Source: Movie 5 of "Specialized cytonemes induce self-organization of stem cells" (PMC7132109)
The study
The authors film single mouse embryonic stem cells (ESCs) and their protrusions, alone, near trophoblast stem cells, or near microbeads carrying Wnt proteins. They compare wild-type cells with lines lacking individual components of the Wnt pathway.

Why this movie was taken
It is one of a set showing protrusions in wild-type and knockout ESCs. The cells here are LRP5KO, lacking the Wnt co-receptor LRP5. These are label-free phase images from 3D hologram tomography, so grey level reflects optical properties of the cell, not a fluorescent marker. Single panel; cells appear dark on a light background. The legend mentions no beads or treatment. The printed clock (min:s) runs from 00:00 to 07:26 over 224 frames, about 2 s per frame. Scale bar 20 µm.

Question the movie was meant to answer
What do the protrusions of ESCs without LRP5 look like, in number, length and position, and how do they behave over time?

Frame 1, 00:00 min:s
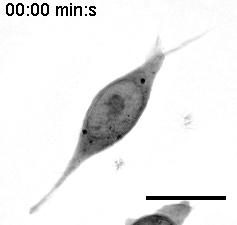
A single mouse embryonic stem cell lacking LRP5 is stretched between attachments at its two ends, its protrusions already extended. Contrast here comes from refractive index, so dense structures stand out without a label: a large oval nucleus fills most of the spindle-shaped body, with a prominent nucleolus inside, and the round, very dense granules in the cytoplasm are probably lipid droplets.

The lower pole tapers into one process about 18 µm long, broad at its base and slightly swollen at its tip, perhaps where it grips the substrate. The opposite pole ends in a blunt cytoplasmic cone bearing a faint, thin sheet with a short spike and a finer filament roughly 15 µm long. In other cells, actin polymerisation drives thin protrusions outward, while retrograde flow and myosin pull them back; microtubules may support the thicker process. One image cannot tell whether the lower process is exploring or is a retraction tail.

LRP5 and the related LRP6 work with Frizzled receptors to bind Wnt and stabilise β-catenin. The movie asks whether cells without LRP5 still make and move protrusions, with LRP6 presumably still present. This cell can at least bear long ones at both poles; a neighbour, only partly in view, has a broad, blunt protrusion. Their dynamics remain to be seen.

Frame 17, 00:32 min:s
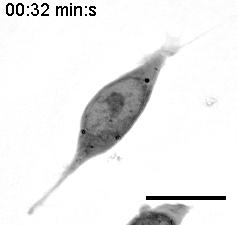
The LRP5-lacking cell is actively extending its upper pole while the long lower process stays put. From about 00:10 a small flap rises on the filament roughly 3 µm out from the cone, while the sheet beside the spike widens; by about 00:20 membrane webs the gap between spike and filament. Its front ends roughly 4 µm beyond the old cone tip. In other cells, Arp2/3-branched actin pushes out such sheets, so the same machinery is probably at work here, perhaps using both the spike and the filament as starting points. The spike is lost as a separate structure, probably absorbed into the sheet, whereas the filament keeps its reach but thins, perhaps feeding membrane or actin into the sheet at its base.

The lower process keeps its length and its swollen tip in place, which supports attachment there, while short, fine side projections flicker along its shaft. The polarity therefore looks like an exploring upper end and a held lower end, though the body has barely moved. The neighbour has meanwhile raised a rounded, bleb-like bump. Losing LRP5 has not stopped rapid protrusion remodelling.

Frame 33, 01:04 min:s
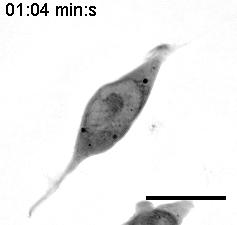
The LRP5-lacking cell switches its upper pole from extension to folding and withdrawal. The sheet stays spread until about 00:48, with a short spike at its outer corner. By 00:54 its margin is pulling back, and it gathers into a dense crescent about 2 µm behind its earlier reach. The higher density suggests membrane and cytoplasm stacking up as a ruffle, probably because adhesion is weak and retrograde actin flow outpaces assembly. The long filament's dense part recedes by several µm toward the cone, leaving a much fainter thread along the same line. Material is therefore probably drawn back into the cell while a thin core or fibre remains; a slight lift out of focus could add to the fading.

The lower process thins and loses its swollen tip, so the swelling was not a lasting grip structure. From about 00:50 the tip sends out a thin hook, briefly reaching roughly 1.5 µm farther. A small fan forms on its shaft at about 00:40 and travels roughly 4 µm toward the body, near 10 µm/min, perhaps carried by cortical flow. The neighbour's bleb enlarges early, then persists.

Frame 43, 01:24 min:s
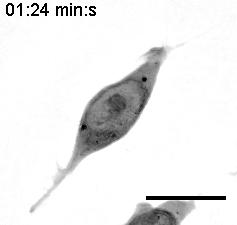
The LRP5-lacking cell is now remodelling both ends without moving its body. At the upper pole the folded sheet draws back by roughly another micrometre and compacts over the cone, which fits a poorly attached ruffle being pulled in by retrograde actin flow, while a few fine spikes appear at its outer corner. The long filament is still there: only a short stub near the cone is dense, but a very faint thread reaches at least 13 µm beyond it. Its outer part has therefore thinned rather than detached or been fully retracted.

The lower process takes back its brief hook by about 01:14, returning its tip to where it was before the hook grew. The hook thus looks like a short probing extension from a tip that stays held. The fan on its shaft grows into a pointed flap with a thickened base and keeps creeping toward the body by about 3 µm, until it stalls near the process base at about 01:20. Cortical flow could carry it, though new actin assembly on its bodyward side would look similar. The neighbour's bleb starts to flatten at the end, perhaps as contractile cortex rebuilds beneath it.

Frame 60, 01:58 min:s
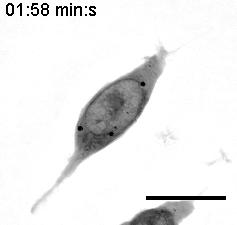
The LRP5-lacking cell is taking its folded membrane back into the cell at both ends while starting a new, smaller protrusion at the upper tip. The ruffle keeps sliding rearward, by roughly 2 µm, and shrinks until only a few short spikes remain on the cone's flank by 01:58. This fits retrograde actin flow and disassembly after a failed attachment. From about 01:46 a small spiky sheet rises at the apex, probably from renewed actin assembly, beside the persisting faint filament.

On the lower process, the flap collapses by about 01:40, leaving a low bump that travels to the base, which thickens. The tip stays put despite a slight hook, consistent with a held end. Another dense droplet and a sharper nuclear envelope become visible, probably through a slight change in focal level.

The neighbour's bleb shrinks gradually through the interval and is almost flush with the outline by the end. A slow decline over about half a minute, after a rise within a few seconds, is consistent with a rebuilt actomyosin cortex pulling it in.

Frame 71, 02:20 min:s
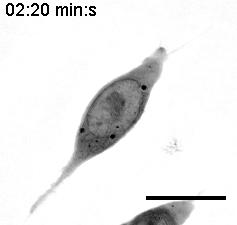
The LRP5-lacking cell abandons its newest protrusion at the upper tip while its droplets shift slightly sideways. The spiky apical sheet stays up until about 02:08, then loses its spikes and packs into a dense, rounded cap by 02:16–02:20. This is a second, smaller round of extension and folding, again probably because retrograde actin flow outpaces assembly in poorly attached membrane. The spikes left on the flank merge into a smooth shoulder, as the last ruffle is absorbed. The filament outlasts both sheets, so it is probably a more stable structure, perhaps a bundled actin filopodium or retraction fibre.

All three large droplets move together by about 0.7 µm across the cell toward one flank, while the nucleus barely moves and both poles hold their positions. Cortical tension or a slight roll of the cell could do this; there is no sign of travel toward either pole. The lower process exchanges its hooked tip for a tapered one with a faint thread about 1 µm long, either new growth or a fibre coming into focus. Small granules appearing below the nucleus may also reflect focus. The neighbour's bleb has not returned.

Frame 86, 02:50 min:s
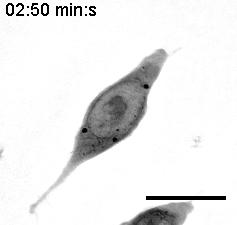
The LRP5-lacking cell completes the reabsorption of its second protrusion and enters a quieter phase, with both poles still holding their reach. At the upper tip, the dense cap spreads into a paler, blunt end by about 02:36, and the flank shoulder smooths into the cone. This fits disassembly of the folded actin and return of its membrane; no new sheet replaces it. Only about 4 µm of the filament is obvious at the end, though a barely visible thread continues beyond, so the outer part has thinned rather than gone.

The lower process loses most of its side projections and becomes a smoother, thinner shaft. By 02:36 its tapered tip becomes a small foot, later with a faint curved fibre beside it, probably a renewed contact with the substrate. Thinning without shortening suggests tension along a held process.

The body's flank hollows beside the upper droplet, while the nucleus and one lower droplet shift by roughly 0.7 and 1 µm toward that same flank, perhaps reflecting uneven cortical contraction or a slight roll. The nucleolus looks rounder, through nuclear rotation or focus. The neighbour's blunt protrusion becomes more angular.

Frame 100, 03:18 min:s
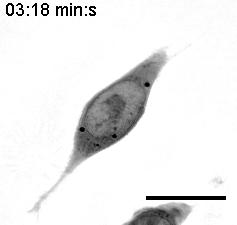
The LRP5-lacking cell leaves its quiet phase and puts out small, fine protrusions at both poles without changing its overall reach. At the upper apex, the blunt cone grows a thin, spiky fringe by 03:14–03:18, probably a third round of actin-driven protrusion, still much smaller than the first sheet. The filament becomes visible for about 6 µm again as a small knob on it moves outward by roughly 1 µm after 03:00, with a fainter thread continuing beyond. Material is probably being added or carried out along the existing thread, by new actin growth or by a motor.

The lower process turns its small foot into a splayed tip with short spikes, beginning around 03:00. This looks like a tip testing or renewing its contact while the shaft stays held. Cytoplasm fills more of the process base, ending in an abrupt shoulder by 03:14, perhaps pushed there by cortical contraction.

The hollow beside the upper droplet smooths out and the shifted lower droplet moves back almost 1 µm, suggesting the local tension was transient; the elongated nucleolus and newly visible granule may reflect rotation or focus. The neighbour develops a dense fold within its protrusion.

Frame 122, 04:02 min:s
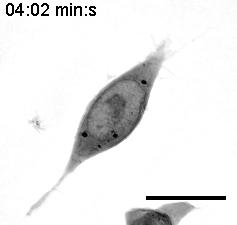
The LRP5-lacking cell launches its strongest upper-pole protrusion since the first sheet. The fringe first packs into a dense tip by 03:32, then a pale sheet emerges beyond it from 03:40 and grows into a spiky tuft about 2 µm past the old apex. Assembly probably outpaces retrograde flow again, with bundled actin in the spikes. Meanwhile the denser cone behind it narrows, and fine threads appear on its flank. The knob on the long filament travels about 2 µm farther out by 03:50, to roughly 9 µm from the cone, at about 3 to 4 µm/min, then turns back; the thread itself is traceable for about 13 µm. Outward carriage followed by inward flow along one filament would explain this.

The lower process gathers its splayed tip into a single taper by 03:32 and gains roughly 1 µm, so the spikes were transient probing.

The body becomes a smoother spindle. In the last 8 s, one lower droplet slides almost 2 µm, mostly inward from its flank, and the nucleus looks narrower, perhaps from cortical tension, although rotation or focus could contribute. A small granule approaches a larger droplet until they almost touch.

The neighbour loses its dense fold and pushes out a new, persistent lobe on its other side.

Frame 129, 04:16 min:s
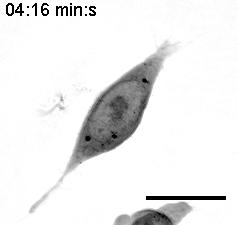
The LRP5-lacking cell fans out its upper protrusion while its body narrows and its lower tip gives a little ground. The tuft keeps its reach but spreads sideways across the filament's base, with new spikes splaying toward it, probably as branched and bundled actin assemble together. The knob on the filament slides about 1 µm back toward the cone. The fine threads on the cone's flank shorten to stubs by about 04:14, so they were transient.

At the lower pole, the tapered tip rounds into a small knob and withdraws about 1 µm. A very faint line lies beyond it and may be a retraction fibre left on the substrate, suggesting partial loss of grip.

The body slims by roughly 1 µm as one flank flattens, and the nucleolus looks more compact. The lower droplet beside that flank is displaced over 1 µm farther inward with it. Cortical tension could squeeze the cell this way, though rotation would look similar.

The neighbour's new lobe proves short-lived: it draws in by about 04:08, and a smooth bleb about 4 µm wide bulges nearby by 04:12, probably pressure-driven.

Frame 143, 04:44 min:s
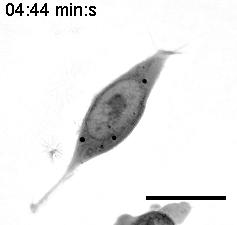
The LRP5-lacking cell folds its third upper-pole protrusion while its lower tip spreads again. By 04:26 the spiky tuft has collapsed into a dense crossbar, now about 2.5 µm behind its former reach, and denser cytoplasm fills the cone up to it. The bar resembles the earlier ruffles, so retrograde actin flow is probably again gathering poorly anchored membrane. Two fine threads remain beyond it, one from each side of the tip, consistent with filopodia or retraction fibres that outlast the sheet.

From about 04:30 the lower knob flattens into a foot about 2 µm wide, with little change in overall reach. This suggests renewed substrate contact, so the earlier slip was brief. A faint flap also appears on the shaft near the body.

The small granule parts from its droplet, ending about 3 µm away and overlapping the nucleus in projection; their near-contact therefore did not lead to fusion. The neighbour keeps its bleb, although it flattens, and starts a second, smaller one by 04:44.

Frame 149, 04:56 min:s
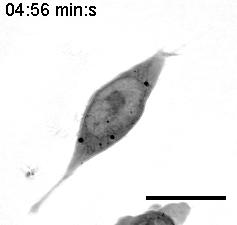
The LRP5-lacking cell keeps dismantling its third upper protrusion and, at the lower pole, trades its spread foot for a tapered tip. The dense crossbar loses its arm on one side of the apex and shortens on the other, slipping back by less than 1 µm. What remains is a narrow ridge on one flank beside a pointed tip, consistent with retrograde flow and actin disassembly, as in the earlier rounds. At least one fine thread still reaches beyond it.

The foot narrows into an elongated wedge by about 04:48 without losing reach, so its spreading was brief while the hold persisted. The small flap on the shaft merges into the process base, whose cytoplasm now ends in a cleaner taper.

The lower flank flattens by roughly 1 µm, perhaps from cortical tension or slight rotation. The granule overlapping the nucleus moves over 1 µm farther from its former droplet partner, further evidence against fusion. The neighbour's larger bleb flattens more while its smaller one persists.

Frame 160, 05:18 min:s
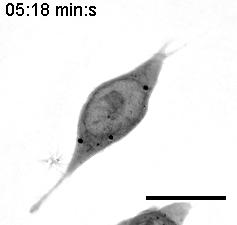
The LRP5-lacking cell begins a fourth round of protrusion at its upper pole, this time with a narrow spike rather than a broad sheet. The last ridge of the folded membrane shrinks until only the fine thread, still carrying a small knob, is obvious on that flank by about 05:08. From about 05:04 the pointed tip beside it extends, reaching roughly 3 µm farther and leaving a fork. Bundled actin probably drives this thin extension, while the older thread again outlasts the sheet and its knob barely moves.

The body becomes fuller around the nucleus as the cone narrows, with a hollow below the upper droplet and a bulge beyond it. That droplet moves about 1 µm toward the lower pole, mostly after 05:10, so cortical contraction may be squeezing cytoplasm out of the cone, although rotation could contribute. The granule over the nucleus drifts another micrometre toward the nucleolus in projection.

The lower process keeps its reach as its wedge compacts into a small knob, supporting a persistent hold. The neighbour's smaller bleb flattens almost into its outline.

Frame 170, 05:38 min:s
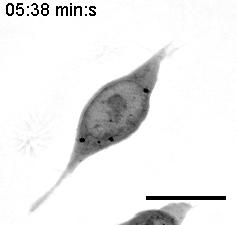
The LRP5-lacking cell fills its newest upper spike with cytoplasm instead of folding it back, so this fourth round differs from the sheets before it. From about 05:28 the spike's base thickens until cone and spike form one tapered tip, whose reach barely changes. Denser cytoplasm has probably flowed in behind the actin-driven extension. On the older thread beside it, the knob is drawn back by roughly 2 µm and merges with the thread's base by about 05:34, leaving a fainter line beyond; dense material is again pulled in along a fibre that remains.

The nucleolus and the granule over the nucleus shift together by about 1 µm. This suggests the nucleus is moving or turning and carrying the granule along in projection, so the granule's earlier drift may not all have been its own transport. The upper droplet also slips slightly toward the lower pole, and the hollow below it softens.

The lower process keeps its reach as its knob slims into a taper, consistent with a held tip that keeps reshaping. The neighbour absorbs its smaller bleb and shows a fine spike at the corner of its blunt protrusion from about 05:34.

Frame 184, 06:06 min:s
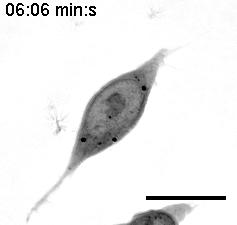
The LRP5-lacking cell reverses its usual polarity: the long-held lower process grows while the upper tip gives ground. A slender, kinked extension carries the lower tip about 3 µm farther, mostly by 05:52, with fine side spikes behind it. Probably actin assembly drives it, perhaps along a fibre left by earlier slippage, so this process is more than a passive retraction tail.

At the upper pole, the filled spike shortens by 2–3 µm into a blunt, denser end, so its filling with cytoplasm did not stabilise it as I suggested. A fine thread still reaches about 6 µm beyond it, and short filaments appear on the cone's flank.

What is probably one small granule at the base of the lower process stays put until about 05:56, then moves roughly 3 µm into its neck within 10 s. That speed fits motor-driven transport along microtubules, though cytoplasmic flow is possible.

The body's bulge flattens into a smoother spindle, suggesting tension or slight rotation. The nucleolus looks more compact, perhaps because the focal level changed. The neighbour keeps its corner spike.

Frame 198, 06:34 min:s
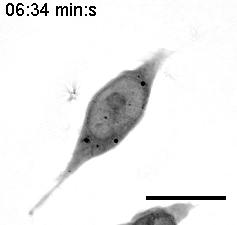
The LRP5-lacking cell takes back most of its recent lower extension while starting a fifth round of protrusion at the upper pole, returning to its usual polarity. The lower tip withdraws steadily by almost 2 µm, loses its kink and side spikes, and ends as a small knob on a straight shaft. The new growth was therefore poorly anchored, and contractile tension probably reeled it in. A small flap rises near the process base by 06:30.

At the upper pole, spikes appear around 06:20 and the blunt end becomes a pale, frayed fan by 06:34, with little gain in reach. Actin probably spreads the edge while denser cytoplasm stays behind in the cone. The long thread shortens or fades beside it.

The body becomes narrower and angular, with a shoulder below the cone, and the upper droplet shifts just under 1 µm toward that pole and about 1 µm sideways. The granule over the nucleus moves about 1 µm away from the nucleolus, so it is not simply carried by the nucleus. The granule in the lower neck nearly stops, shifting back and forth by 1 µm or less, so its rapid run was brief.

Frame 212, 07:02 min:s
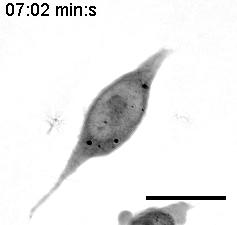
The LRP5-lacking cell fills its fifth upper protrusion with cytoplasm while its lower tip ventures out again. The frayed fan becomes a smooth, denser cone by 07:02 with almost no gain in reach, and the shoulder below it smooths away. As with the earlier filled spike, cytoplasm has probably followed the actin-driven edge; that spike later shortened, so filling need not mean lasting support.

At the lower pole, the knob thins into a fine taper reaching roughly 1 µm farther by about 06:54. The flap near the base is absorbed as cytoplasm widens the neck. The neck granule stays almost in place until 07:00, shifting by less than 1 µm, and is lost from view in the last frame; a second granule lies about 3 µm nearer the body.

The nucleolus and the granule over the nucleus shift about 1 µm, partly toward the lower pole, suggesting slight nuclear movement. A small granule abuts or overlaps the upper droplet, without clear evidence of fusion.

The neighbour inflates a round bleb about 3.5 µm wide, mostly between 06:48 and 06:52; this speed fits pressure-driven detachment of membrane from cortex.

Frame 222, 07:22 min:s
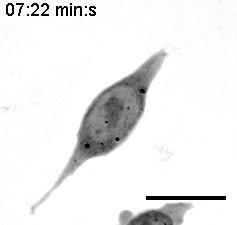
The LRP5-lacking cell draws in slightly at both poles while its nucleus settles toward the lower end. The filled upper cone loses roughly 1 µm, so filling with cytoplasm again failed to hold its reach. Very faint threads show beyond the tip by 07:22, perhaps retraction fibres. The fine lower taper gives back about 1 µm, mostly after 07:06, and gathers into a small hooked foot, another brief probing extension ending on a held process.

A granule in the lower neck, probably the one seen there at 07:00, runs about 2 µm toward the body by 07:06, as fast as the earlier outward run. That would fit motor-driven transport reversing along microtubules better than steady flow, although the gap at 07:02 leaves some doubt. It then meets a second granule near the process base, where the two cannot be told apart.

The upper nuclear margin and upper droplet shift over 1 µm toward the lower pole, leaving more cytoplasm at the cone's base. The two large lower droplets move in opposite directions, so slight rotation probably adds to any contraction. The nucleolus looks longer and a small dense nuclear body clearer, which may also reflect rotation or focus. The neighbour's bleb persists.

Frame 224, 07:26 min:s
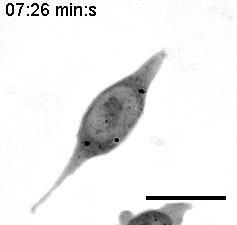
The LRP5-lacking cell ends the movie with both poles nearly still while organelles inside it keep moving. The upper cone keeps its reach and faint threads; the hooked lower foot shrinks only slightly, so the process is still held.

A granule at the base of the lower process moves a little over 1 µm toward the body, mostly by 07:24, then almost stops. It continues the bodyward direction of the recent run, but it may be either of the two granules that met there. Stop-and-go movement of this kind fits motor-driven transport, though it does not prove it. A lower droplet and a small granule nearby shift by 1 µm or less in different directions, so local forces or flow are probably involved, not just movement of the whole cell. The neighbour's bleb persists.

Over about seven minutes, this cell has made roughly five upper protrusions, none lasting, beside one persistent lower process. LRP5 is therefore not needed to form or remodel protrusions here; whether their number, length or stability is altered requires wild-type comparison.

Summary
This LRP5-lacking stem cell keeps a two-ended shape, with a restless upper pole and a lower process that is held near its tip. Actin assembly probably pushes the upper membrane out, and retrograde flow and myosin pull it back where adhesion is weak.

The cell made about five upper protrusions. A sheet spread by 00:32, then folded into a ruffle by 01:04. A smaller sheet rose from 01:46 and was reabsorbed by about 02:36. A spiky tuft grew from about 03:14 to 04:16, then collapsed by 04:26. A spike (from 05:04) and a frayed fan (from about 06:20) filled with cytoplasm instead, yet each later shortened. A thin filament outlasted the early sheets. Its dense part receded in the first minute or so but a faint thread stayed, and a small knob later travelled out along it and back.

The lower process, about 18 µm long, persisted throughout while its tip reshaped and sent out brief extensions of 1 to 3 µm, the largest by 06:06. The body barely travelled; its nucleus and droplets shifted slightly, often sideways, and a partly visible neighbour blebbed repeatedly.

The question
This movie answers the question partly. The LRP5-lacking cell bears one long process at its lower pole and usually one main protrusion at the opposite pole, plus fine threads and spikes (00:00, 04:16, 07:26). The lower process stays near 18 µm, with a brief extension at 06:06. Upper sheets and spikes reach a few µm and turn over in about one to two minutes, whereas the filament reaches roughly 15 µm at 00:00. LRP5 is therefore not required to form or remodel protrusions in this cell. The wild-type cell in the companion movie is likewise a spindle with a process at each end and tips and side sheets that remodel, so no gross difference is obvious, but one cell of each cannot show whether number, length or stability is altered. In later work on populations, more LRP5-lacking than wild-type ESCs formed such protrusions (over 56% within 3 h), while their response to soluble Wnt3a was reduced but not lost [PMC8177892]. No Wnt source is present here.

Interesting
1. The two poles differ lastingly: upper protrusions turn over while the lower process persists. Adhesion could be stronger below, or microtubules could stabilise that process. The asymmetry is clear; its cause is a guess. Imaging paxillin, F-actin and microtubules together, then severing the lower process with a laser, would test adhesion and tension.

2. Small loads move both ways in the protrusions. A granule moved about 3 µm into the lower neck within 10 s around 06:00, and one there ran about 2 µm back between 07:00 and 07:06. On the upper filament a knob moved out by about 3.5 µm (03:00–03:50) and returned by 04:34, at 4 to 5 µm/min. The granule could be on microtubules and the knob on actin. The movements are visible; the motors are a guess, and the granule was briefly lost at 07:02. Labelled lipid droplets or lysosomes, tip-protein and actin reporters, and brief nocodazole treatment would test it.

3. The neighbour makes rounded blebs while the main cell makes sheets and spikes. Its first bleb rose within several seconds but took over half a minute to sink (00:30–02:00). Cortical tension or adhesion may differ between cells of presumably the same genotype. The difference is visible, but the neighbour is cropped. Myosin and membrane reporters, blebbistatin and varied substrate adhesion would test it.

